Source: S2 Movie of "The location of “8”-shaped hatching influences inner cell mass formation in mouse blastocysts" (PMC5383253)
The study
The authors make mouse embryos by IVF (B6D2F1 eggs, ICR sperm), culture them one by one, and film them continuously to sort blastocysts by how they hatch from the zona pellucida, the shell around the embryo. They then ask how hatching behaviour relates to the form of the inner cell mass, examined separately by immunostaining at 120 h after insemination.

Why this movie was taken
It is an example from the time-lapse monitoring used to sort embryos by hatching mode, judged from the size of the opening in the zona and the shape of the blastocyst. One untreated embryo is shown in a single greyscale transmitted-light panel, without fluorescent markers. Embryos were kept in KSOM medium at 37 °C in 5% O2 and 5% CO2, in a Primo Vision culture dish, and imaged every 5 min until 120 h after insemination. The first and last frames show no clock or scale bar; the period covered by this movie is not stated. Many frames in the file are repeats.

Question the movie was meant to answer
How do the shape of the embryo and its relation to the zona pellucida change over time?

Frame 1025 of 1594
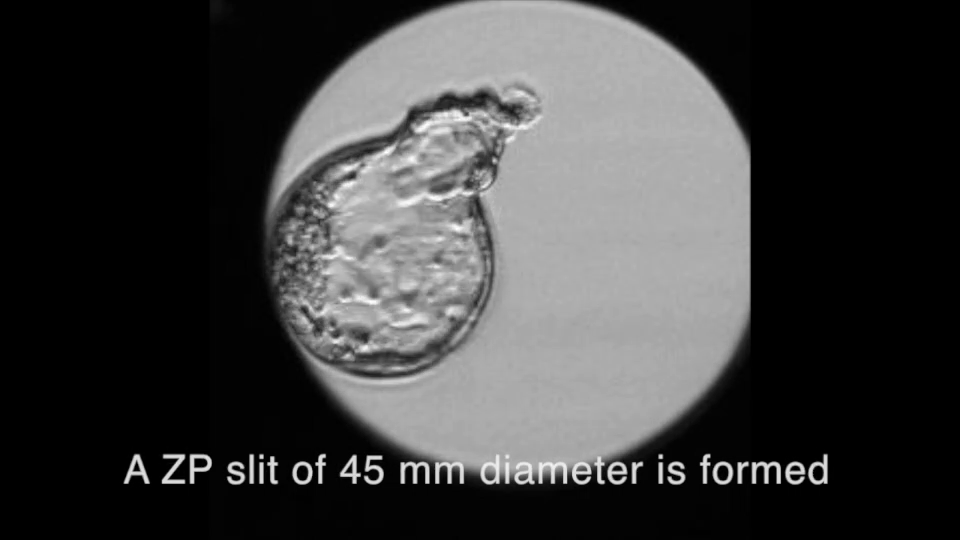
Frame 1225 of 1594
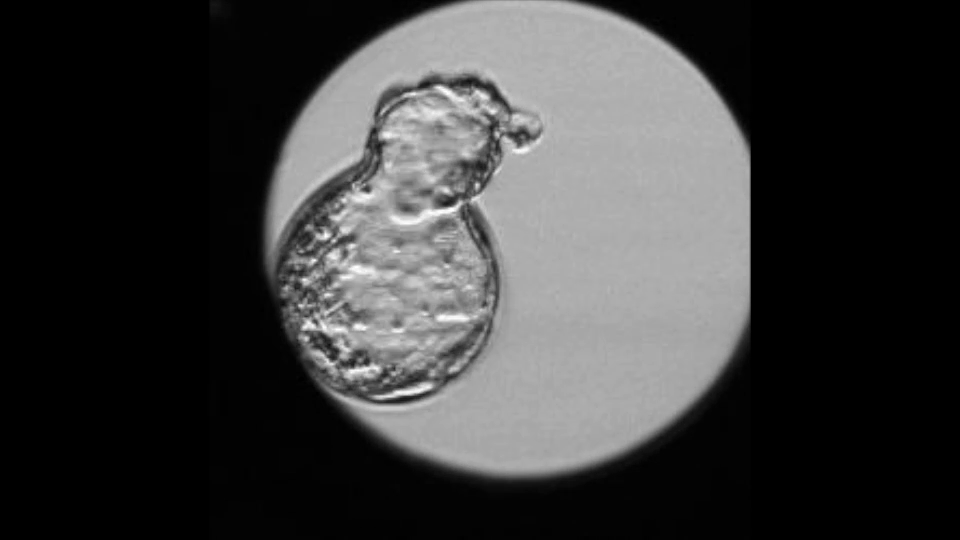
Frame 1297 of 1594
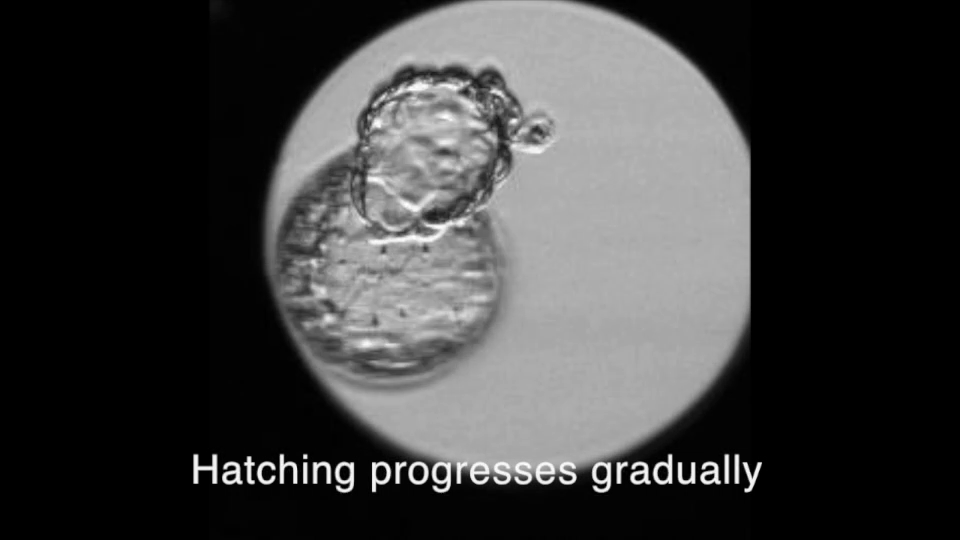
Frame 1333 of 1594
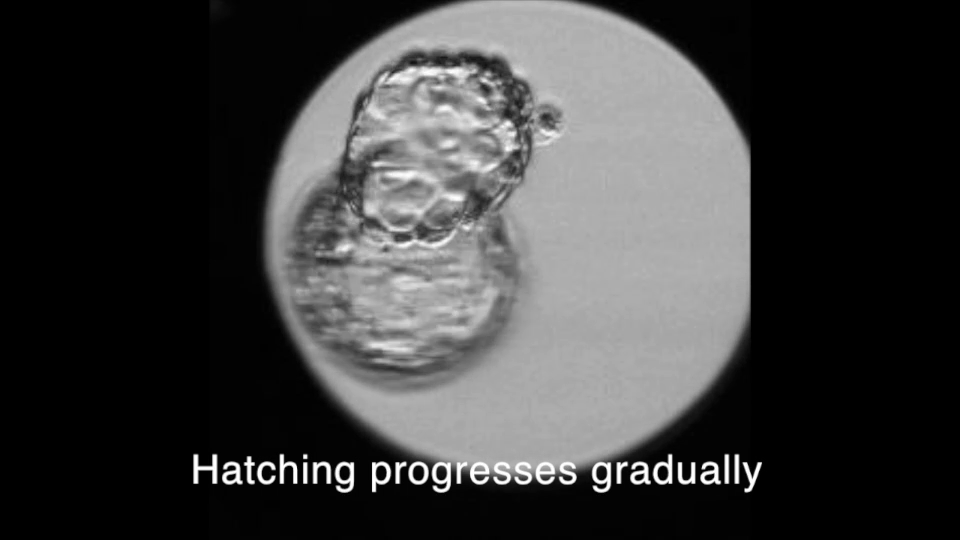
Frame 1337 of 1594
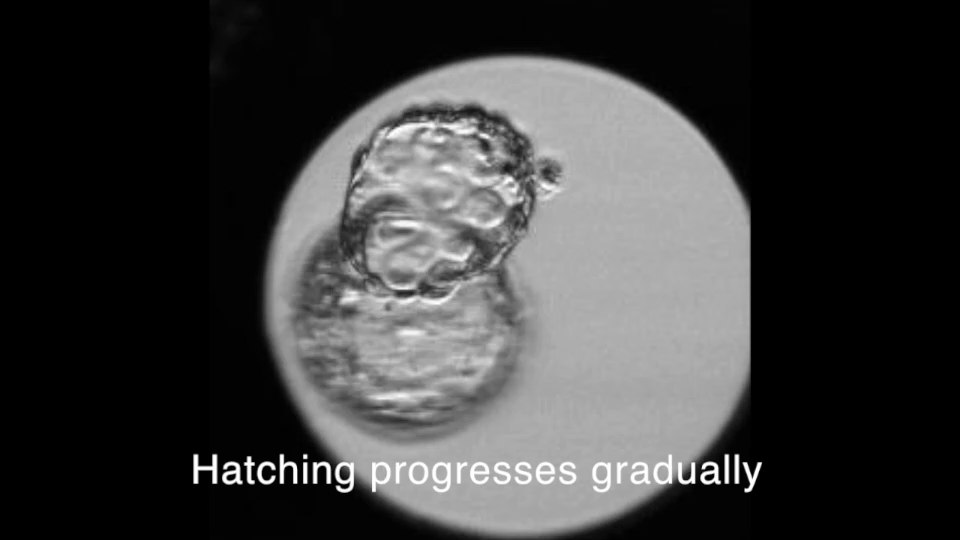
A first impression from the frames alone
Escape adds volume outside the shell without emptying the inside. After the 955–977 burst, the enclosed part regains most of its width and roughly keeps it while the outer lobe becomes almost as wide. Hatching here looks less like passage of a fixed-size embryo and more like growth of a second, unrestrained compartment. If one fluid pressure acts on both sides, nothing pushes the enclosed part out while the rim still grips the waist. That could explain why the embryo remains straddled at the end despite a wide slit. The widths are seen; volumes are uncertain because of tilt and overlap, and the mechanism is inference.

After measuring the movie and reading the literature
Hatching embryo inflates outside without emptying the inside
In one half-hatched mouse embryo, the part outside the shell grew nearly as wide as the part inside while the inside barely narrowed, which suggests, without proving it, that the embryo gained fluid rather than squeezing itself out.

First, what cannot be tested: the claim needs volumes, and S2 is one embryo in one plane, without membrane, fluid or pressure markers. It has no U-shaped replicate in the other movies.

A blastocyst leaving through a slit could pass out, its inside shrinking as the outside grows, or keep swelling, with the new volume collecting where no shell restrains it. In this embryo (1 of 1) the shape change fits swelling once the burst is over. Between frames 1027 and 1375 the lobe grows from about 95 to 200 px wide while the enclosed part stays at 217-222 px. Had the lobe been filled from the enclosed half, that half would be about 141 px (assuming round shapes in depth). The burst is different: from 955 to 1027 the summed proxy does not rise. Late widths are uncertain because the lobe lies in focus over a defocused inside; frames 1027-1129 are a still and the field jumps at 1336.

The enclosed width is not simply kept. At 1450-1456 the lobe falls from 208 to 145 px and the enclosed embryo leaves the zona, exposing a crescent; both then re-expand. This suggests a shared cavity. The count weakens it: among five abrupt lobe changes inspected, only this one shows clear withdrawal; three do not, and one is a roll. Defocus could hide a thin gap, but intermittent sealing at the waist is also possible.

I had contrasted this with S1, where a narrow waist seemed to uncouple the halves. That is withdrawn. The fitted enclosed radius in S1 falls at 4 of 4 measured collapses, by 0.6 to 3.3 px, one within error.

The stalling mechanism, equal pressure on both sides, is untested. Nor is stalling itself shown: recording ends at 120 h, and 9 of 12 U-shaped embryos hatched completely.

The source paper already says, for 8-shaped embryos, that the outside part meets no zona resistance, expands readily and receives fluid from inside; Fig 1B(e) draws the U-shape as one cavity, and Fig 2 shows a lobe collapse beside a full-sized inside. PMC5911372 describes continued expansion after a breach. What remains new is a paired description of the two halves in one U-shaped embryo.

Verdict: lobe growth without matching loss of enclosed width is seen in projection; net inflation is likely (about 65%) but inferred; the mechanism of straddling is not shown. Membrane-labelled 3D volumes through several deflations would decide.

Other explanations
1) Passage of fixed-volume contents, with enclosed width kept by the shell or tilt. For: the zona can hold an outline; the burst (f955-1027) shows inside loss 0.77 and lobe gain 0.40 on the proxy. Against: at f1222, still in focus, cells fill the shell to its edge; at f1453-1501 real withdrawal is visible as a crescent. About 15% as full account after the burst.
2) Tilt/focus exaggerates the lobe. For: lobe rises over the enclosed part from f1240. Against: sharp lobe outline grows steadily between focus steps. About 15%.
3) Halves sealed from each other at the waist. For: f991-997, f1294-1297 and f1375-1381, lobe shrinks without clear withdrawal. Against: f1450-1456 joint shrinkage. About 15%; intermittent sealing cannot be excluded.
4) Incomplete exit is only lack of time. Untested, but sufficient; about 60% for that question.

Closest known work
Nearest: PMC5383253 (source, opened, read in full): same idea that the free half expands because no zona restrains it; differs in concerning 8-shaped embryos and in giving no paired size curve. What is left as new is only that paired description in one U-shaped embryo, with one joint shrinkage. PMC5911372 (opened, passages): drilled parthenogenetic embryos kept expanding after cells had emerged through the breach, then hatched elsewhere; no measurement of two parts in the passages read. PMC4682972 (opened, passages): U- and 8-shaped mouse hatching and opening size. PMC3606362 (opened, passages): larger openings give more complete hatching, which bears on straddling. PMC11532623 (review, opened, passages): 8-shaped hatching and inner cell mass splitting. PMC12043133 (abstract opening only): Na+ transport hypothesised to drive expansion.

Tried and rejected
Slit width sets coupling: rejected. S1 outer radius at lobe collapses: 116.7 to 113.4, 120.9 to 120.3, 124.6 to 121.9, 122.3 to 119.9 px (fit residuals 0.4-1.3 px). All 4 fall, one within error; a 2-3 px fall is roughly 6-8% of the volume of a sphere, so S1 is not evidence of uncoupled halves. A fifth S1 collapse could not be fitted beforehand (f1102). Joint deflation as the rule in S2: rejected (1 of 5). Net gain across the burst: not supported. Automatic S2 silhouettes failed; S2 circle fits at f400, f802, f955-1009 and f1339-1450 failed or were biased; S1 inscribed-circle curves contaminated by the lobe, used only to locate collapses; S1 refits at f1177, f1183, f1198 failed in a check (f1183 repeated successfully). No micrometres or hours assigned: no scale bar or clock.

